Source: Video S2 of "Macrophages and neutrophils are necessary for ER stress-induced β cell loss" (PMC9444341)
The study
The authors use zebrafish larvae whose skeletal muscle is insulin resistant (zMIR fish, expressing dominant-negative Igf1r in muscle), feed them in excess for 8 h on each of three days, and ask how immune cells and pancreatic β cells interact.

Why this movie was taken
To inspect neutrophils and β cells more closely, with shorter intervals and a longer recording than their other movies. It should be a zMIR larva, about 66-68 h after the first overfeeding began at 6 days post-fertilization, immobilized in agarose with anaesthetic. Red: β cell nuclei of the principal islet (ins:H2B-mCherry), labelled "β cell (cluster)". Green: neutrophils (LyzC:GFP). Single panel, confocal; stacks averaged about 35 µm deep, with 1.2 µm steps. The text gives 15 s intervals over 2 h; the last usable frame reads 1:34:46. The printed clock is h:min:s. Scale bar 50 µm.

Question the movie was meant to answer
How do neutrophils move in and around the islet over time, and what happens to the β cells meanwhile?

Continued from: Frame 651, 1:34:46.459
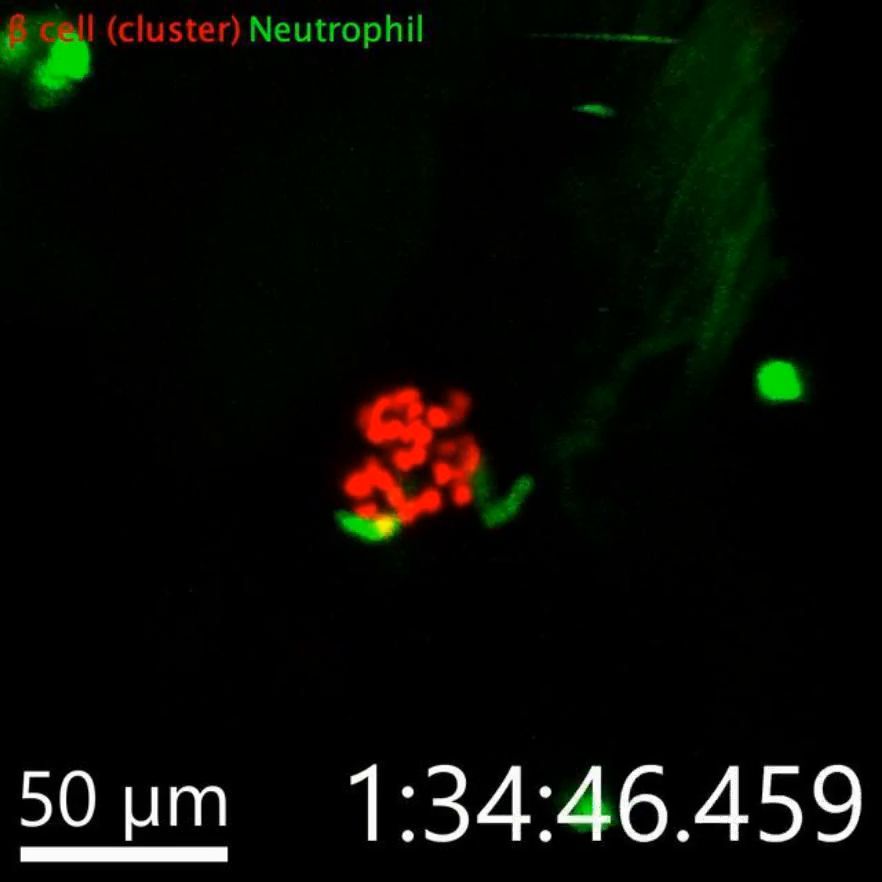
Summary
In this overfed larva with insulin-resistant muscle, neutrophils visit the principal islet in repeated bursts. Two kinds of movement overlap. At the islet, rod-shaped or curved neutrophils appear and vanish, often within seconds, along the same shoulder, flank, nuclear gap and lower margin (0:00-0:38), probably inside unlabelled vessels. In surrounding tissue, neutrophils crawl amoeboidly, mostly at 10-30 µm/min. Most pass by, but one follows the islet's edge and then leaves for the muscle (8:51-14:24), one touches the flank at 39:31 and another the lower edge at 57:37.

Contacts lengthen mid-movie. GFP occupies the nuclear gap at every sampled time from 46:54 to 1:13:02, and at 1:00:12 neutrophils also hold the flank and lower margin. The long-held GFP then appears to slide out along the flank and shoulder (1:13:23-1:14:25). Afterwards visits are short and sparse: between 1:20 and 1:30 the main sites are occupied at only about two in five sampled times, against every sampled time from 0:50 to 1:10. Familiar sites are still refilled at 1:34:46. Throughout, β cell nuclei remain a coherent cluster. A sudden shared shift at 1:06:29 is probably a recentred recording, not a response of the islet.

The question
The movie answers this partly. Neutrophils contact the islet repeatedly, from brief visits (0:00-0:38, 1:24:05-1:29:15) to a hold of over 26 min (46:54-1:13:02). Several gather around 1:00:12, but there is no lasting accumulation by 1:34:46. Directed recruitment is not established, because many tissue neutrophils pass or turn away. GFP overlapping nuclei (0:27:19, 0:38:24) does not prove entry among β cells, since depth and vessels cannot be seen here.

β cell nuclei show no evident loss, fragmentation or division; their mCherry signal fades gradually and is too saturated to exclude subtle condensation. H2B-mCherry cannot report insulin secretion or cell contacts, and 95 min is short for a proliferative response. This recording has no control larva. A companion control was sampled about once a minute, with neutrophils and β cells sharing one channel, which is too different for a fair comparison. None of this behaviour can therefore be tied to insulin resistance or overfeeding.

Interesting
1. *Fixed routes.* Across the movie, GFP at the islet traces one curved line from shoulder through flank and gap to the lower margin, and a bend off the flank refills after emptying (1:31:19, 1:34:46). In a companion zMIR recording with labelled endothelium, rod-shaped neutrophils follow a vessel reaching the islet and can stay there for minutes; in other work the zebrafish principal islet is already highly vascularized by 72 h post-fertilization (PMC6401103). Islet capillaries probably guide these cells; I am confident, though not certain for this larva. A kdrl reporter or injected dextran together with LyzC:GFP, viewed slice by slice, would test this.

2. *A reversible hold.* The nuclear gap stays occupied for over 26 min while hair-thin streaks elsewhere suggest blood still flows, and the GFP then leaves along the shared route. Local adhesion or trapping in a narrow capillary could explain this. I am confident of a hold, and moderately confident that it was mainly one cell. Photoconverting that neutrophil, labelling red cells to follow flow and blocking integrins would separate these explanations.

3. *Uneven responses among tissue neutrophils.* Some approach, while others at similar distances turn away. An islet cue could be weak or intermittent, neutrophils could differ in sensitivity, or the approaches could be chance; my confidence in attraction is low. Three-dimensional tracks could be compared with random walks, with control and normally fed larvae, and after blocking chemokine receptors such as Cxcr2.

